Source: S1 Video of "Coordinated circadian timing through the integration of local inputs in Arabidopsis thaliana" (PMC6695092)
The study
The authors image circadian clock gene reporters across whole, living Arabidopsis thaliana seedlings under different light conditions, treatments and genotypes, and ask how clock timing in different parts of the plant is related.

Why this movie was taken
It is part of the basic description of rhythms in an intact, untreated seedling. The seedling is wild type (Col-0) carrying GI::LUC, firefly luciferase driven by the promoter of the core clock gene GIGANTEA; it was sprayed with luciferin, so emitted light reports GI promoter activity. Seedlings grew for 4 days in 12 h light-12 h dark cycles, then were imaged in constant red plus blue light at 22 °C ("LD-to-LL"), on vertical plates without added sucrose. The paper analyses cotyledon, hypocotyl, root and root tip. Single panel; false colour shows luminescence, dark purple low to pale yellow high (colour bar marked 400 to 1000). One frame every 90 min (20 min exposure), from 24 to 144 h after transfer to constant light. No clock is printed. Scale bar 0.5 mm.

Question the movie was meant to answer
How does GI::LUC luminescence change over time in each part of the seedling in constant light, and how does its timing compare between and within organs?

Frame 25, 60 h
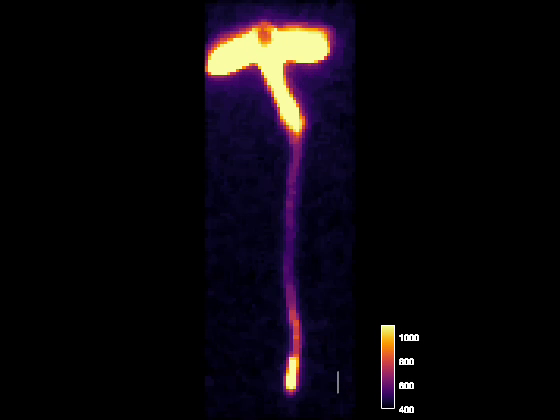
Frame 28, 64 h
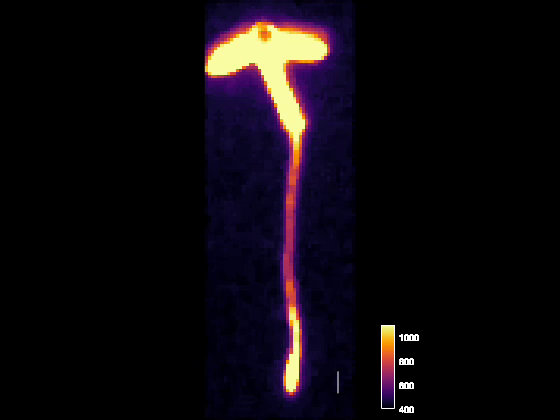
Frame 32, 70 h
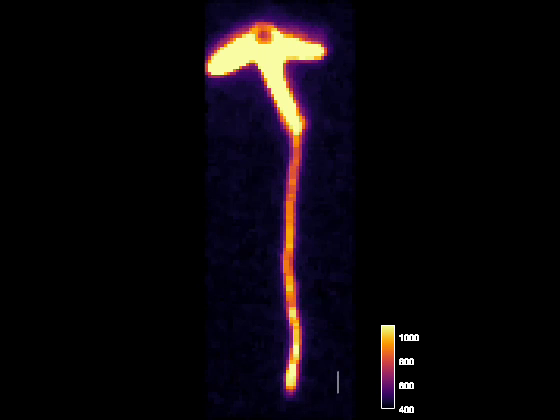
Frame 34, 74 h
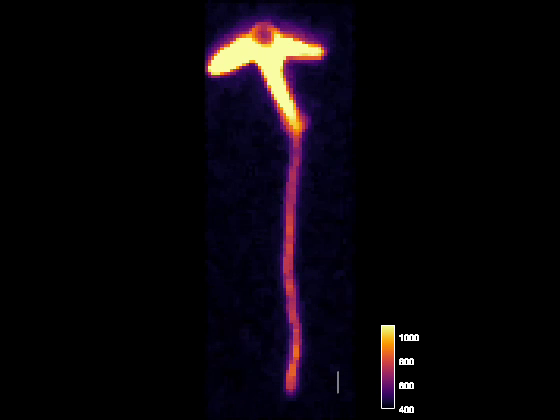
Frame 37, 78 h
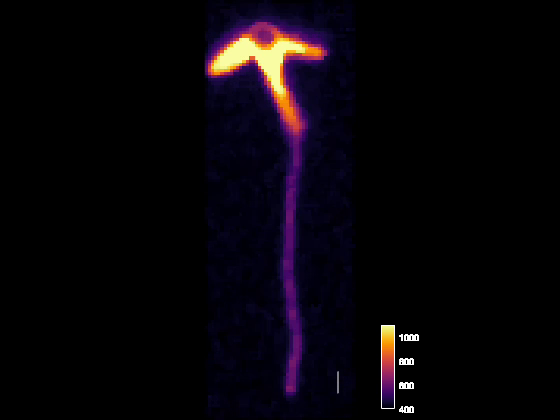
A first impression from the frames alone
Two regions at opposite ends of the root, the lower hypocotyl spot and the root tip, turn up together every readable cycle while the root between them is 6-10 h late. Seen: the spot turns up at about 54, 82, 110 and 138 h and the tip at about 54, 81-82, 111 and 138 h. They match within about one 90 min frame for four cycles, although they are several mm apart and the middle root turns at about 60, 91-92 and 121-122 h. Inference: either the two tissues share a cell state that sets a similar period of about 28 h (for example meristematic or primed cells, such as an incipient adventitious or junction root primordium), or a fast long-distance signal links them without setting the root between, or the match is chance. The notes describe the two sites separately and do not compare them.

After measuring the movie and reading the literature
Stem base and root tip turn together
In this one seedling a spot low in the stem and the root tip start to brighten within about an hour of each other each day, well before the root between them, but this match fails in some other seedlings and in darkness, so two separately set fast regions explain it better than a link.

First, what could not be tested: whether spot and tip periods vary together from plant to plant, and what cells make up the spot. Those decide between a shared state and two separate clocks, so the cause below is inferred.

The observation holds. I recovered luminescence from the false colour and followed the tip as it grew. In 4 of 4 readable cycles of this one seedling, the lower hypocotyl spot (53.8, 80.9, 108.5, 136.4 h) and the root tip (52.8, 79.7, 108.5, 136.1 h) reach their trough within 1.2 h. The middle root follows at 56.8, 85.9 and 115.5 h. By the visible rise it is 6 to 10 h late. Peaks are clipped, and the spot falls about 2-4 h after the tip, so only the turn is shown to match. The pairing is not exclusive: all the lowest hypocotyl, the apex area and one cotyledon edge turn within about two hours of the tip.

What grows with time is the lag of the root, as expected if regions start in phase after light-dark cycles and then run at different speeds.

Two of the five other movies can test the pair, and both separate it. In seedlings never entrained (S4) the lower hypocotyl turns about 9-14 h after the tip. In darkness (S5) the periods are about 29 and 23 h. These are other light conditions, so a link acting only after entrainment in constant light is not excluded.

Within the same condition the paper's phase plots are mixed. Fig 2H, probably this plant, shows the match. Fig 3H, with a pattern like S4D, shows a near match too, at about 125 h in the last cycle; this counts against a one-plant accident. Fig 4G does not match: hypocotyl about 114 h, tip about 122 h. Population means also differ, 25.4 against 26.9 h, but they come from the hypocotyl centre.

Cutting leaves organ periods not significantly changed, although some first-cycle phases shift. That argues against a long-distance link without testing the spot itself.

The paper describes the two early regions and the waves between them, but the passages I read do not state the spot-tip match. The nearest other paper reports the upper root and tip nearly in phase with the lower root later. What is left as new is one plant's explicit spot-tip timing.

I judge two separately set fast regions with similar periods most likely, about 75%. Unclipped spot and tip periods from the authors' deposited data, across many plants, would decide.

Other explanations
1. Shared cell state giving similar periods in constant light (meristem-like or primordium cells). Test needed: a marker, plus plant-to-plant covariance; neither can be run here. For: near match in 2 of 3 LD-to-LL plots; lateral-root bends synchronise with the root tip (PMC4506504). Against: Fig 4G; S4 and S5 separate; darkness lengthens hypocotyl and shortens tip period (Fig 6A); no visible outgrowth at the spot by 144 h. A light-only version is not excluded. About 15%.
2. Fast long-distance signal linking spot and tip. Test needed: cut this seedling type and time the spot itself; the movie S3 gives only one unclipped trough. Against: S4, S5 and Fig 4G dissociate; after cuts organ periods do not differ significantly (Fig 3E-G), though first-cycle phases do shift in 1 organ after the hypocotyl cut and 3 organs after the double cut (S5), no longer significant in the final cycle; modelled shoot-to-tip coupling did not create the waves (PMC8935279). About 4%.
3. Display artefact (clipping, drift, stray light). Against: the troughs are unclipped, drift is small, and Fig 2H shows the shape independently of the movie's display. Stray light from bright neighbours into the spot is not separately tested. About 4%.
4. Light-dark history alone with no period difference. Against: the lag grows with time. About 2%.

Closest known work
Nearest opened: PMC5988422 (Gould 2018, passages). Same: CCA1-YFP upper root 56.6 h and root tip 56.2 h, lower root 58.0 h, so the two ends are nearly in phase with a later part between; two waves, with period differences plus coupling. Different: top of root rather than a hypocotyl spot, one cycle quoted, other reporter.
PMC6695092 (source, opened): both early ends and the late root, plotted in Fig 2H; spot-tip match not stated.
PMC8935279 (passages opened): waves converge from hypocotyl and tip on the slow root; no lower-hypocotyl spot.
PMC4506504 (passages opened): root bend synchronises with tip by 48 h; other site and stimulus.
PMC5006879, PMC8559795: search openings only.
Left as new: only the explicit timing of the lowest hypocotyl against the tip, in one plant.

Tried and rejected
Region choice and smoothing as the source of the match: no. Fixed tip region: rejected, the tip moves about 28 px. Spot and tip as the only matching pair: no. S6 as a test: rejected, clipped and no late root. S3 as a cut test of the spot: weak, one unclipped trough (119.2-119.5 h vs 121.8-123.4 h root). My first report called the match a single-plant coincidence; Fig 3H and S4D count against that and I narrowed it. S7 and S8 not opened. Searches found no direct study of a clock at the hypocotyl-root junction.

